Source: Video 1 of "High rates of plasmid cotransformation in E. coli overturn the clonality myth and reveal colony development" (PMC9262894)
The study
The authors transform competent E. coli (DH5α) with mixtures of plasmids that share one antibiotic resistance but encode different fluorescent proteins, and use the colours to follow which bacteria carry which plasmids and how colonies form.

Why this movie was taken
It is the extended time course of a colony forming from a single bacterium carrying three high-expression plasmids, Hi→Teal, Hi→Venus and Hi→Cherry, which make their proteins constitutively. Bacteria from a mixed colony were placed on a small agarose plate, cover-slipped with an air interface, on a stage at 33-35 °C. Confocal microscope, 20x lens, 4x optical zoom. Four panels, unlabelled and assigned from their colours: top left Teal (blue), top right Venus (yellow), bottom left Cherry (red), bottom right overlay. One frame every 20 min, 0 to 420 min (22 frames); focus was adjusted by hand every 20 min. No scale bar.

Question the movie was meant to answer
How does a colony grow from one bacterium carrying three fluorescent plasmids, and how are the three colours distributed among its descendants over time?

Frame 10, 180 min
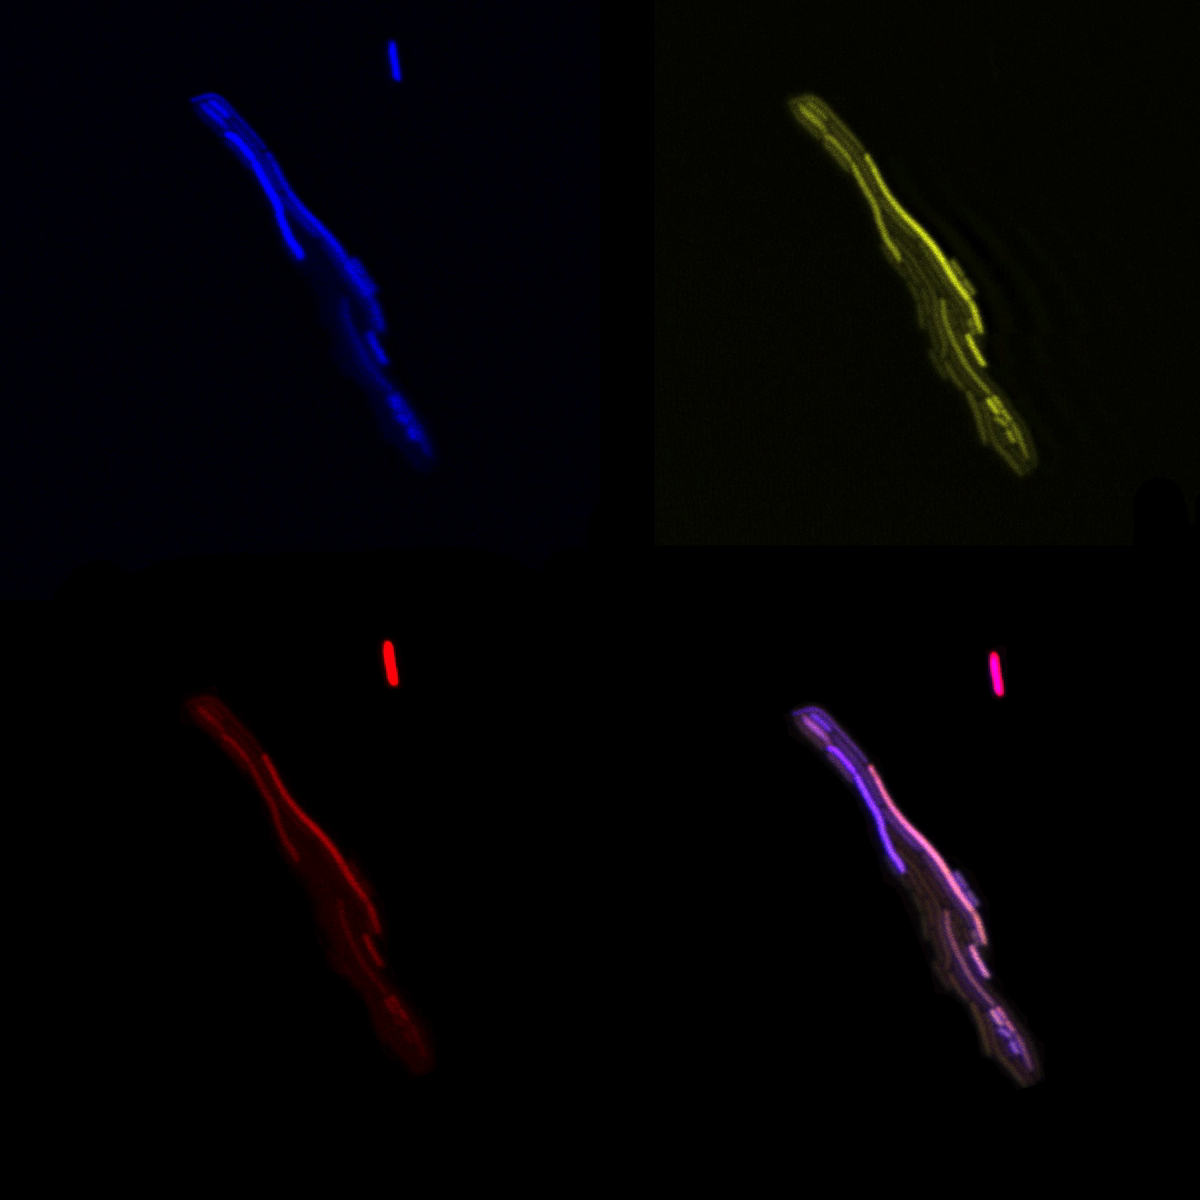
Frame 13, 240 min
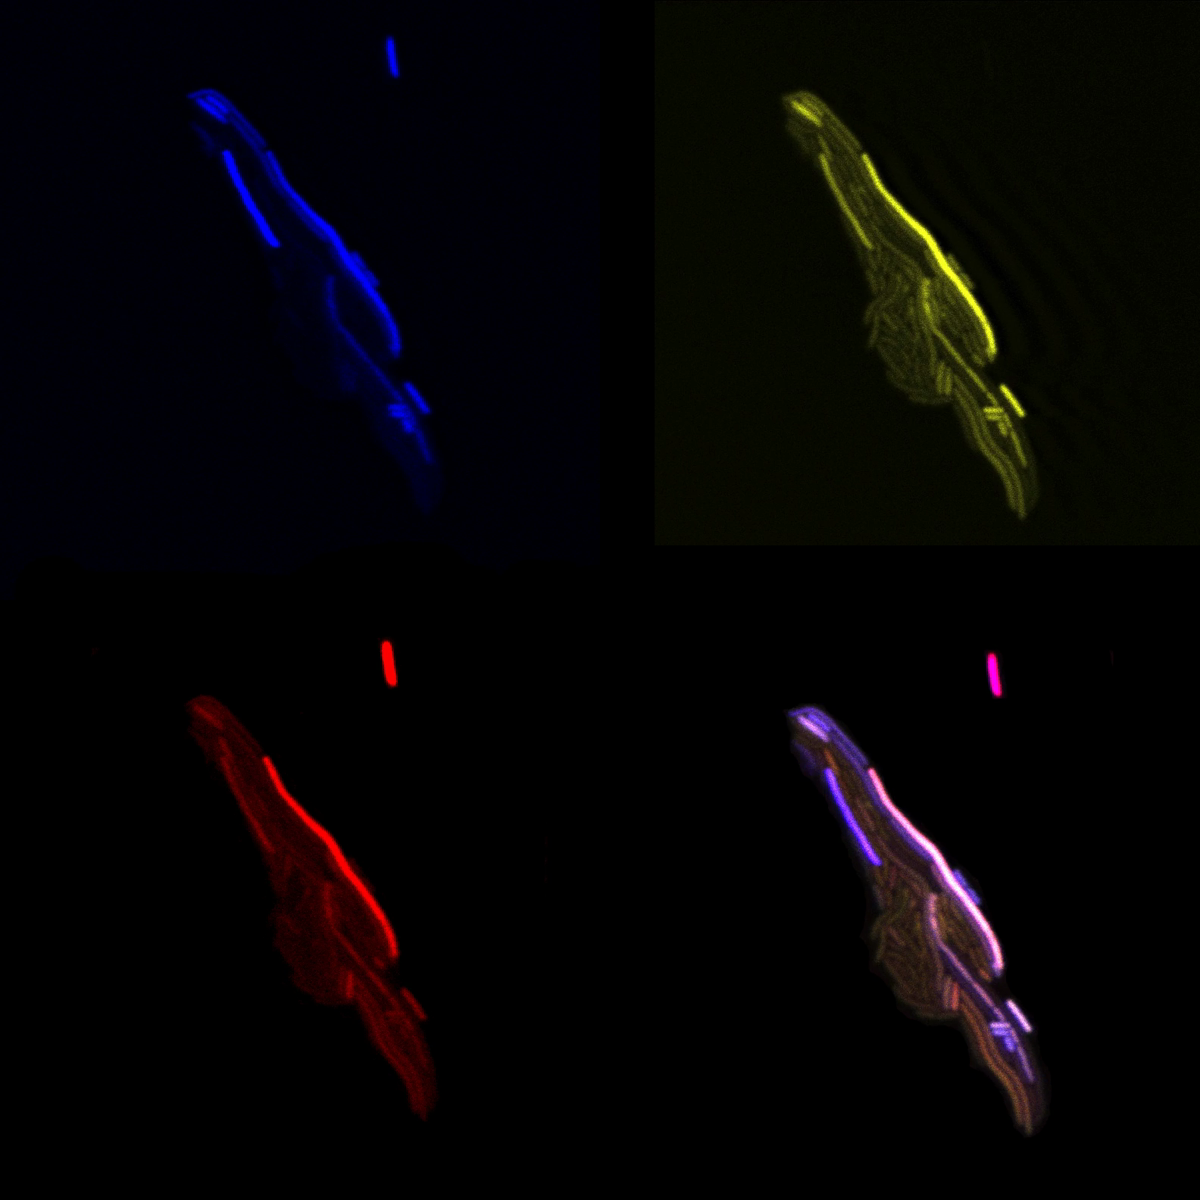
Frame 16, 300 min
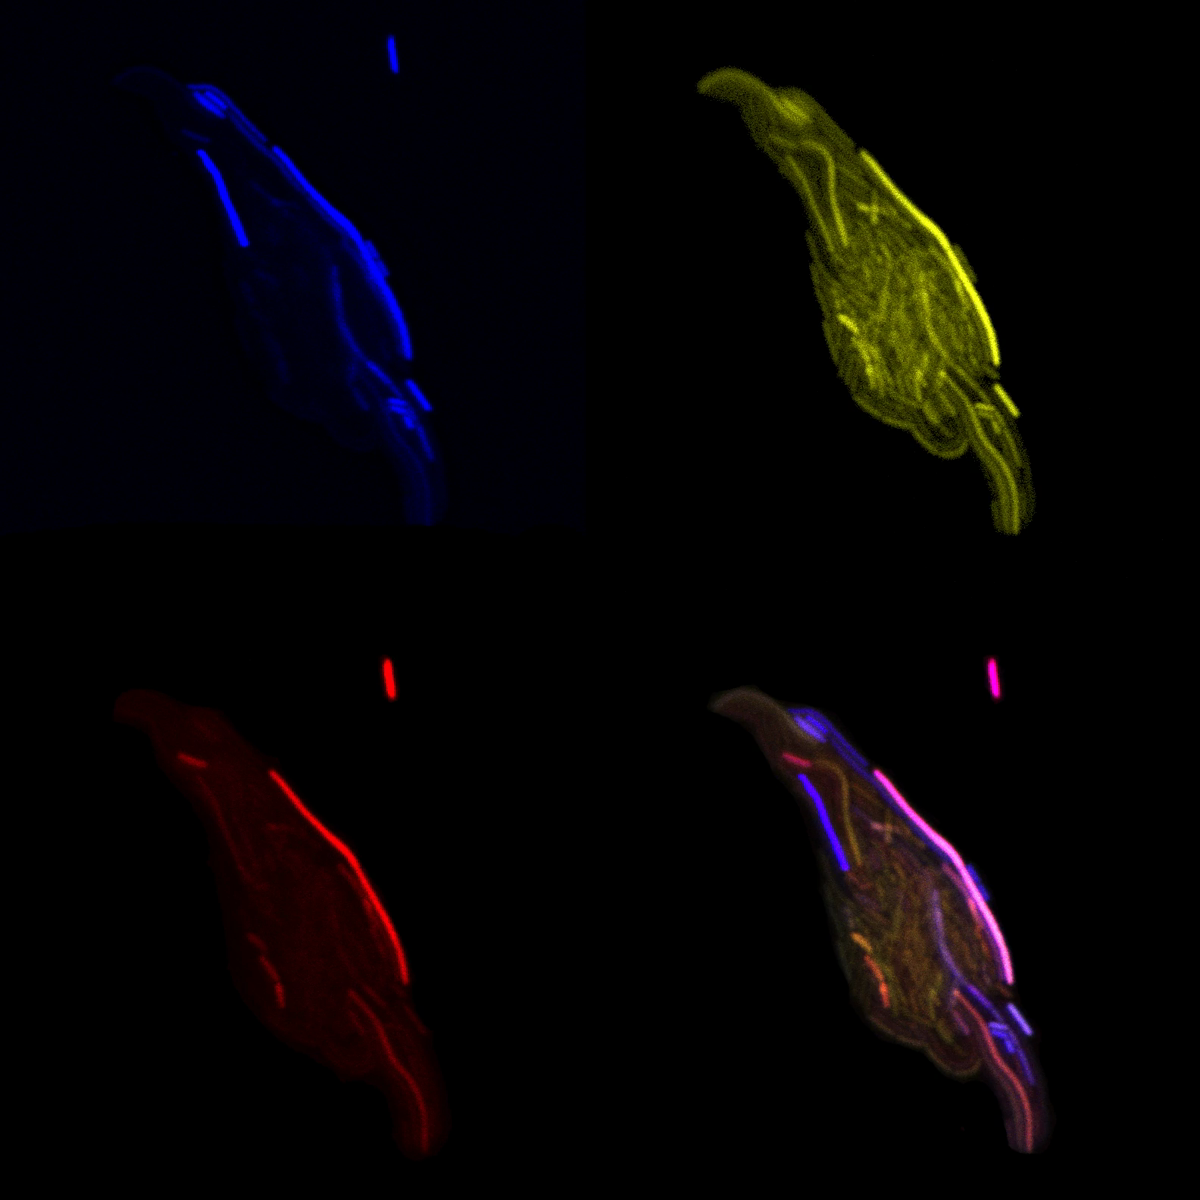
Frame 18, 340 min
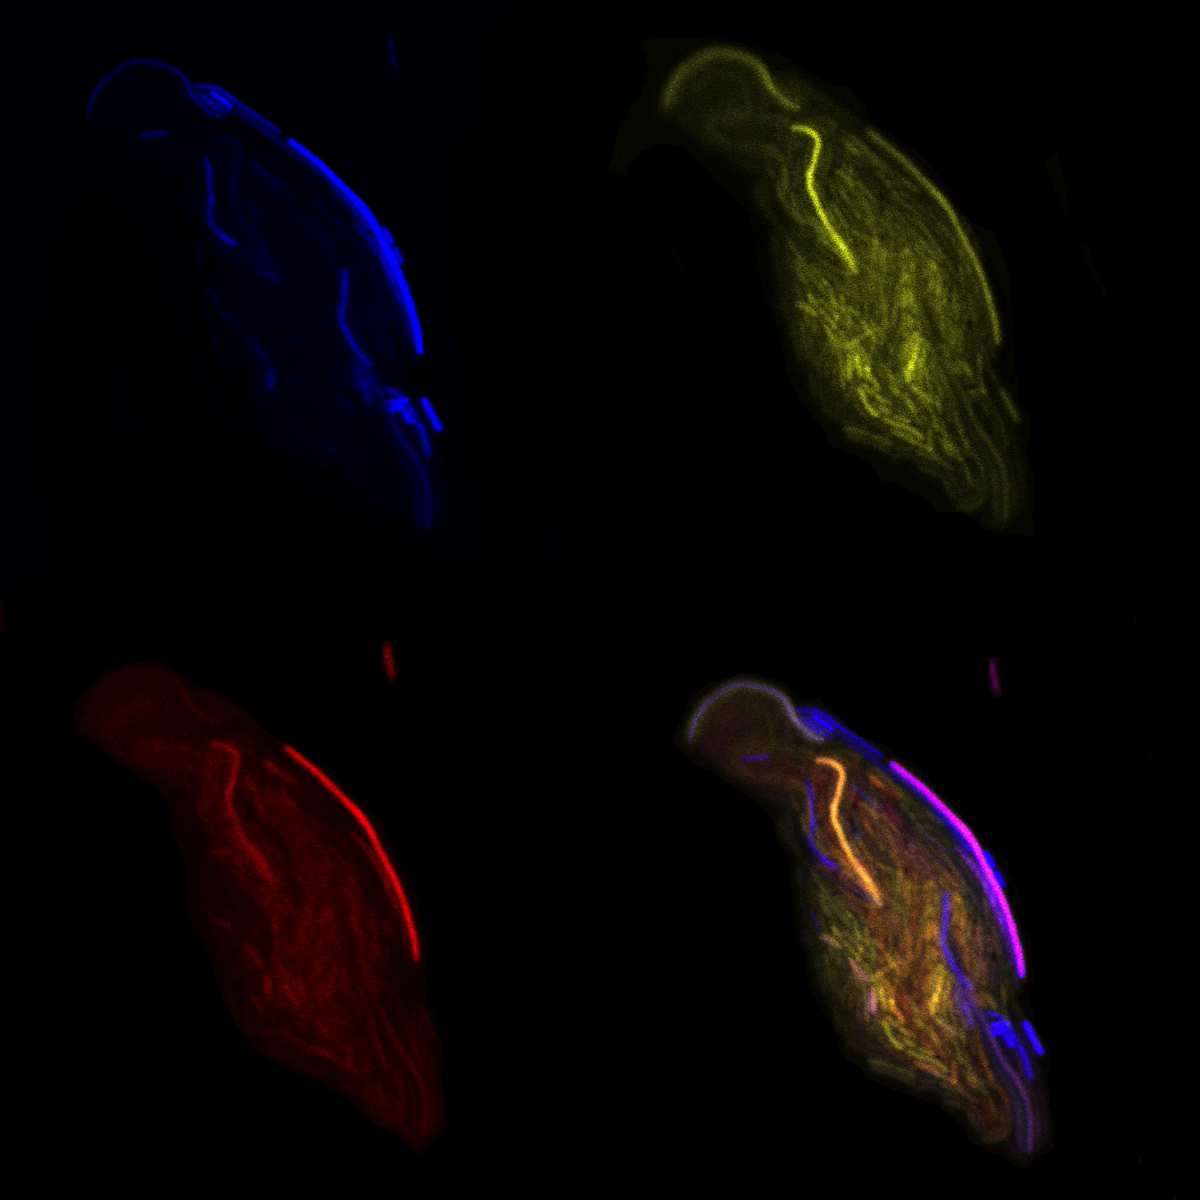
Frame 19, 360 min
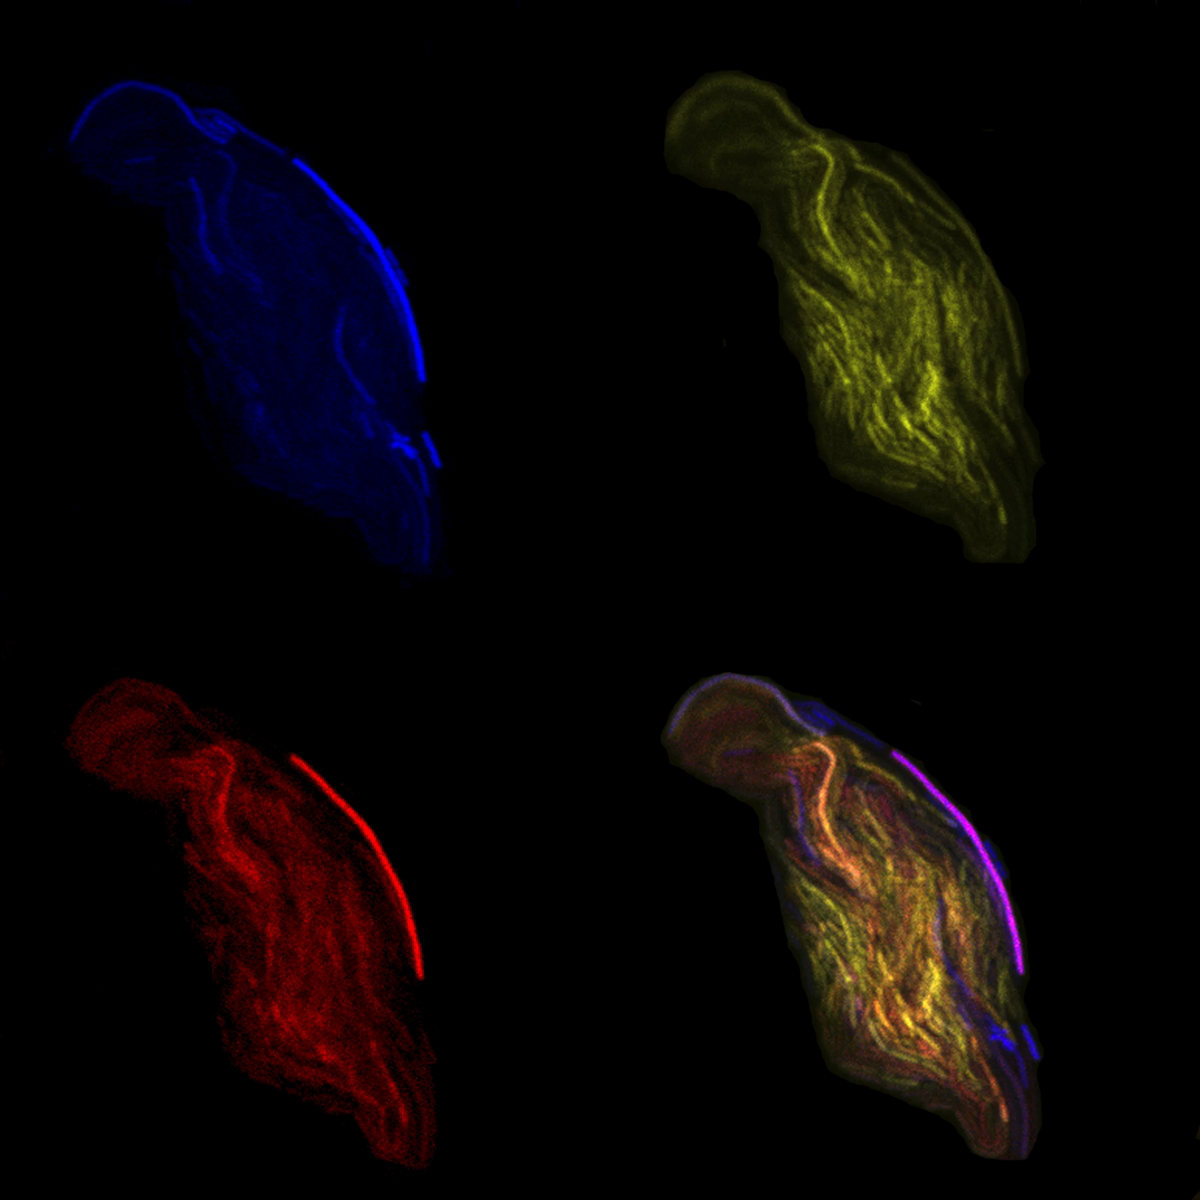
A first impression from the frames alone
One clone splits into bright, nearly arrested cells and dim, fast-dividing cells. Seen: from about 140-180 min dim cells multiply, while the edge file, the Teal-rich file and the short bright cells barely lengthen; the dim cells then make nearly all of the later colony. The dim cells are lower in total signal as well as altered in ratio. Established: growth dilutes stable protein, and high expression costs growth. Inference: arrested cells may keep the founder's accumulated load while growing cells settle to a lower level. In that case brightness records arrest more than plasmid inheritance. Alternatively, a heavy plasmid load causes the arrest. If bright cells fail to multiply, bright cells are a biased sample of the plasmid types that propagate.

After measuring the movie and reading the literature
Bright sister bacteria stall while dim ones multiply
In a colony grown from one bacterium carrying three fluorescent plasmids, four of five bright cells that could be followed stalled or slowed while the dim cells spread to make most of the colony, but one late bright filament seemed to keep lengthening, so brightness goes with poor growth here without being proof of it.

Cause is untested: no plasmid count, low-expression control, fixed gain or no-laser control exists here. What can be tested is who grows.

The colony begins as one filament bright in three colours. Of five bright objects that could be followed, three are static: a short cell at 30-36 pixels from 160 to 400 minutes, a Teal-rich file at 103-109 pixels from 220 to 320 minutes, and a Cherry-bright rod at 29-32 pixels from 260 to 320 minutes (41). The fourth, the edge filament, slows gradually, from about 24% per frame at 60-80 minutes to about 1% after 300 minutes (17, 25). It still gains about 44% between 140 and 320 minutes, so 'nearly arrested' is too strong for its early part. The fifth speaks against the finding: an interior Venus/Cherry-bright filament goes from 110 to 184 pixels in 40 minutes (41), although refocusing may contribute.

Meanwhile the dim area grows 8.4-fold from 140 to 320 minutes and the Teal-bright area does not grow (30). Dim rods are resolved beside bright ones until 240 minutes, so they are not defocused bright cells (2, 19). In the second colony, dim area rises from 444 to 5,512 pixels while bright area stays near 1,100-1,600 (41). That is a repeat at area level only, since its single cells cannot be measured (30).

The favoured explanation is growth/expression coupling: cells that grow dilute stable protein, slow cells do not, and unequal plasmid or expression burden may decide who slows. The Venus gap appears by 80-100 minutes, before the main slowdown (25, 30). Yet the footprint then grew no faster than the edge filament (20, 25), so early dilution of the dim cells is not demonstrated. Retention of the founder's protein could explain the static cells. The edge filament becomes brighter in Venus relative to the short cell, but fading of the short cell would look the same. The short cell also loses Cherry relative to the filament without growing (25), which suggests that hue can shift by bleaching or failed renewal; this is one cell under changing display. Blue-light damage is a serious rival (32), although dim neighbours continue to expand.

The source paper shows the same cells in Fig. 7, S7 and S8 (5, 38, 40), notes founders that fail to divide, and attributes colour lineages to plasmid load (6). It does not link brightness to growth in the text read. Costs of multicopy plasmids and strong expression are known (31, 39). What remains new is a within-clone example: two colonies by area, four of five objects in one.

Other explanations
1. PASSIVE RETENTION of founder protein. For: 3 static bright objects (17, 41). Against: the filament keeps its brightness though it lengthens 44%; interior cells seem to become bright late (26), unless they came into focus. Edge/short Venus rise is ambiguous (25). 0.15 as the whole story.
2. HIGH PLASMID LOAD CAUSES ARREST. For: gap before main slowdown (30); known cost (31, 39). Against: one bright filament lengthens (41); no plasmid counts. Part of the favoured 0.5; cannot be separated from its reverse, slow growth causing brightness.
3. PHOTOTOXICITY. For: 445 nm imaging arrests E. coli (32). Against: dim neighbours under the same scan expand (30). Damage sensitised by the bright proteins themselves is untested. 0.2.
4. FOCUS OR OVERLAP. Against, to 240 min: rods resolved side by side (2, 19), lengths agree in three channels (17). For, after 260 min: the colony layers and is refocused, which affects the late bright filament. 0.05 for the main pattern.
5. POSITION or starvation. For: edge filament peripheral. Against: static cells lie at different places and dim peripheral cells spread (2, 3). 0.1.

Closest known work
Nearest opened: PMC10960800 (passages, 31): GFP on a ColE1-like multicopy plasmid in E. coli; GFP tracks copy number, growth falls with mean copy number, single cells vary. Same: expression heterogeneity plus growth cost. Differs: one plasmid, cost compared between strains. Left as new: the split within one three-plasmid microcolony, seen in 2 colonies.
PMC4985164 (passages, 37, 39): strong induction nearly abolishes growth in E. coli microcolonies; differs as all cells are induced.
PMC7193368 (passages, 32): blue light arrests E. coli; a rival.
PMC2377270 (abstract only, 24): GFP dilution marks non-dividing E. coli.
PMC3103578 (abstract only, 28): ColE1 copy number depends on growth rate.
PMC9720003 (abstract only, 27): multicopy segregation and burden, theory.

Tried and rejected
Absolute intensity over time: display changes (1). Bystander as Cherry reference: saturated (20, 25). Cell lengths in movie 2: masks merge (30); replaced by area (41). Dim cells as defocused bright cells: rejected to 240 min (2, 19). Abrupt arrest at 140-180 min: rejected for the edge filament (17). 'All bright cells are arrested': rejected, 1 of 5 lengthens (41). Edge/short Venus as proof of synthesis: withdrawn, ambiguous. Nine searches (22-24, 27-29, 33-35) found no such report, which is not proof of absence.

